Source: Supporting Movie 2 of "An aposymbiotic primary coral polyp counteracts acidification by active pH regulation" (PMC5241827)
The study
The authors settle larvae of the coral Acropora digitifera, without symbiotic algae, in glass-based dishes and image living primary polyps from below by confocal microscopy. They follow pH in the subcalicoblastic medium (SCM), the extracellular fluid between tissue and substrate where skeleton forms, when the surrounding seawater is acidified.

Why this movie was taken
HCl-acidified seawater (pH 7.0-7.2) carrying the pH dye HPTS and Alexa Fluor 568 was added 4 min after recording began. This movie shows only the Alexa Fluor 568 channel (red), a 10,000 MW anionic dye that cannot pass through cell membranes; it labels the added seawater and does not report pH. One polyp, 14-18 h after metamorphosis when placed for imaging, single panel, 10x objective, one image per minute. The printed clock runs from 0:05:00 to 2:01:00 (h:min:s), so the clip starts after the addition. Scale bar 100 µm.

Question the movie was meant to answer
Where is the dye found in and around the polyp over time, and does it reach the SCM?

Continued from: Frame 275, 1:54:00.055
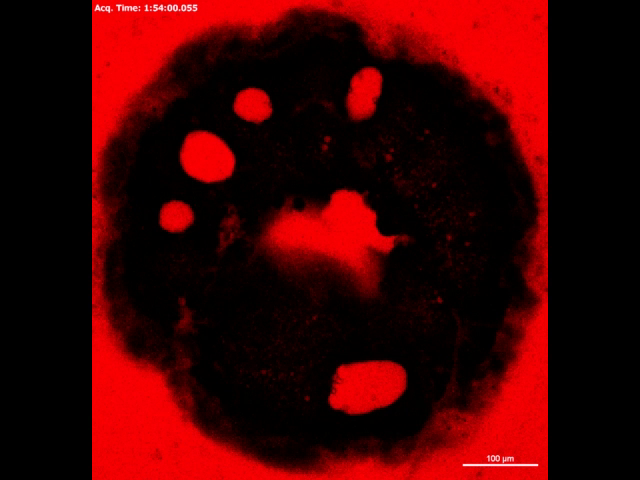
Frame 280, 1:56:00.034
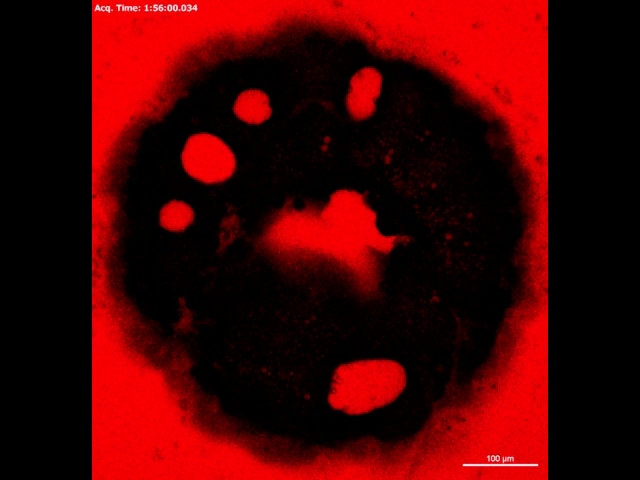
The polyp is ending its fourth flare, so all four have now reversed within a few minutes. At 1:55 the body wall begins to draw back. By 1:56 its margin has retreated on both flanks, while the skirt brightens and blurs, most clearly along the left and lower-left. Labelled seawater is probably returning beneath the wall as it lifts off the glass, driven by contraction of epitheliomuscular cells, perhaps with a shift in coelenteron fluid. On the lower-right flank, the dark base is again distinguishable from the dim skirt, which supports the idea that the wall had only been resting on the glass there.

The margin-side edges of the upper-left SCM pools move back inward by about 2-3 µm, as after the third flare. The lower pool responds a minute later and differently: it broadens by a further 2% at 1:55, its inner edge moving about 2 µm toward the polyp's centre, then begins to narrow. These repeats support a mild, elastic pull on the calicoblastic sheet. All pools hold their plateau and no dye path opens from the rim, so wall movement still neither visibly fills nor flushes the SCM.

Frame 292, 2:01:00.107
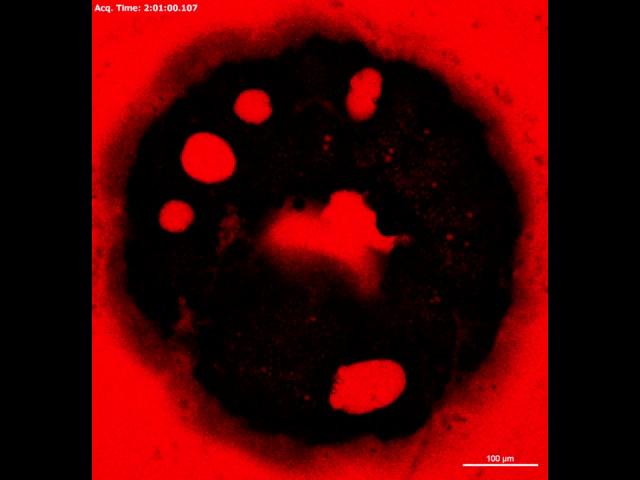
The polyp completes its recovery from the fourth flare: the body wall keeps lifting off the glass, fastest in the first two minutes, and labelled seawater returns beneath it. The dim skirt blurs and becomes clear along the upper-left and right flanks, leaving the scalloped edge of the attached base sharply outlined. The wall thus returns to the raised posture seen between earlier flares.

The SCM pools hold their plateau and move little as the lower pool sheds its flare-linked broadening. The cell edge notching the uppermost left pool draws back slightly, so that pool rounds up. The rings in the lower pool remain, as does the dark particle exposed about an hour ago where its lower notch filled, so both are probably fixed to the glass.

After two hours, the dye has clearly reached the basal pools, most filling coming in the first 20 minutes, while most tissue stays nearly dark apart from a slowly growing scatter of fine specks, and no channel from the rim has appeared. Leakage between cells therefore remains the likeliest route, though vesicles are not excluded. Ions should follow the same path, so SCM pH probably depends on cellular regulation outpacing the leak.

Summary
The young polyp isolates its basal fluid only partly from seawater. Tissue excludes the membrane-impermeant dye at 5 min, but between 6 and 22 min six peripheral pools and a central region fill toward the outside level. The order does not follow pool size. The peripheral pools are very probably SCM between calicoblastic cells and glass. Filling over minutes without a visible channel from the rim suggests restricted leakage between cells, as shown for dextran in another coral, where it first enters the coelenteron (PMC7032929); rapid vesicular transport remains possible. Ions should share a leak between cells, so pH control would probably require calicoblastic cells to keep transporting protons and carbon.

The pools then stay near plateau while cell contacts reshape them. Two lower pools join at about 33-35 min and round into one oval by 2:01. From 25 min to 2:01 the largest upper-left pool enlarges by about 40% and its upper neighbour by 30%, while the upper two-lobed pool shrinks by about 15%. The body wall flares at about 22, 49, 83 and 114 min and reverses within minutes, probably through muscular relaxation and contraction. The attached base stays in place; pools shift or broaden by a few micrometres, but no flare visibly fills or flushes them.

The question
The movie answers most of it. Dye surrounds the polyp at 5 min, enters discrete basal pools from 6 min and nearly reaches plateau by 22 min. The 25 min to 2:01 frames show it retained there and in the central region, with mostly dark tissue and a growing scatter of fine spots. Seawater dye therefore clearly reaches fluid inside the polyp's base, and very probably the SCM: sharp pool edges and fixed crystal-like particles support this. The paper's pH recording of the same polyp adds that the pools and the central region all stood above seawater pH before acid was added. The central region stays high afterwards, which also favours SCM there; in another coral, coelenteron fluid lies below seawater pH in the dark (PMC10904758). Without a depth series, identity is not proven, and the blurred central signal may include coelenteron fluid. The route is inferred, and this channel cannot report pH.

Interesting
1. The body wall flares at intervals of about 27, 34 and 31 minutes. In most flares the skirt darkens inside a nearly fixed outer limit, so the overhanging wall probably comes down onto the glass more than it spreads. A loose neuromuscular rhythm is possible. Acid may not be needed: the paper's polyp kept in non-acidified dye seawater also shows brief, smaller widenings of its base, mostly hours later. Matched recordings before and after acidification, with a muscle relaxant, would test this.

2. Neighbouring pools merge, and most enlarge, while particles inside stay put. Pools in the non-acidified polyp also grow and merge over its first hours, so this is probably normal development. Calicoblastic cells may remodel their adhesion to set the spaces where skeleton forms. Merging and growth are clear; the mechanism is a guess. Live membrane and actin labels with a crystal marker could reveal whether cells peel, retract or re-spread.

3. Fine labelled spots accumulate steadily: on the right side the countable number rises from about 30 at 25 min to about 100 at 2:01. Endocytic vesicles, which carry 10,000 MW dextran in calicoblastic cells of another coral (PMC7032929), are likely, with tiny fluid pockets as the alternative. During the second flare one small spot smeared into a faint cloud that faded over ten minutes, so some are probably pockets. Depth series with a membrane dye and endocytosis inhibitors would separate these and test vesicular delivery to the SCM.

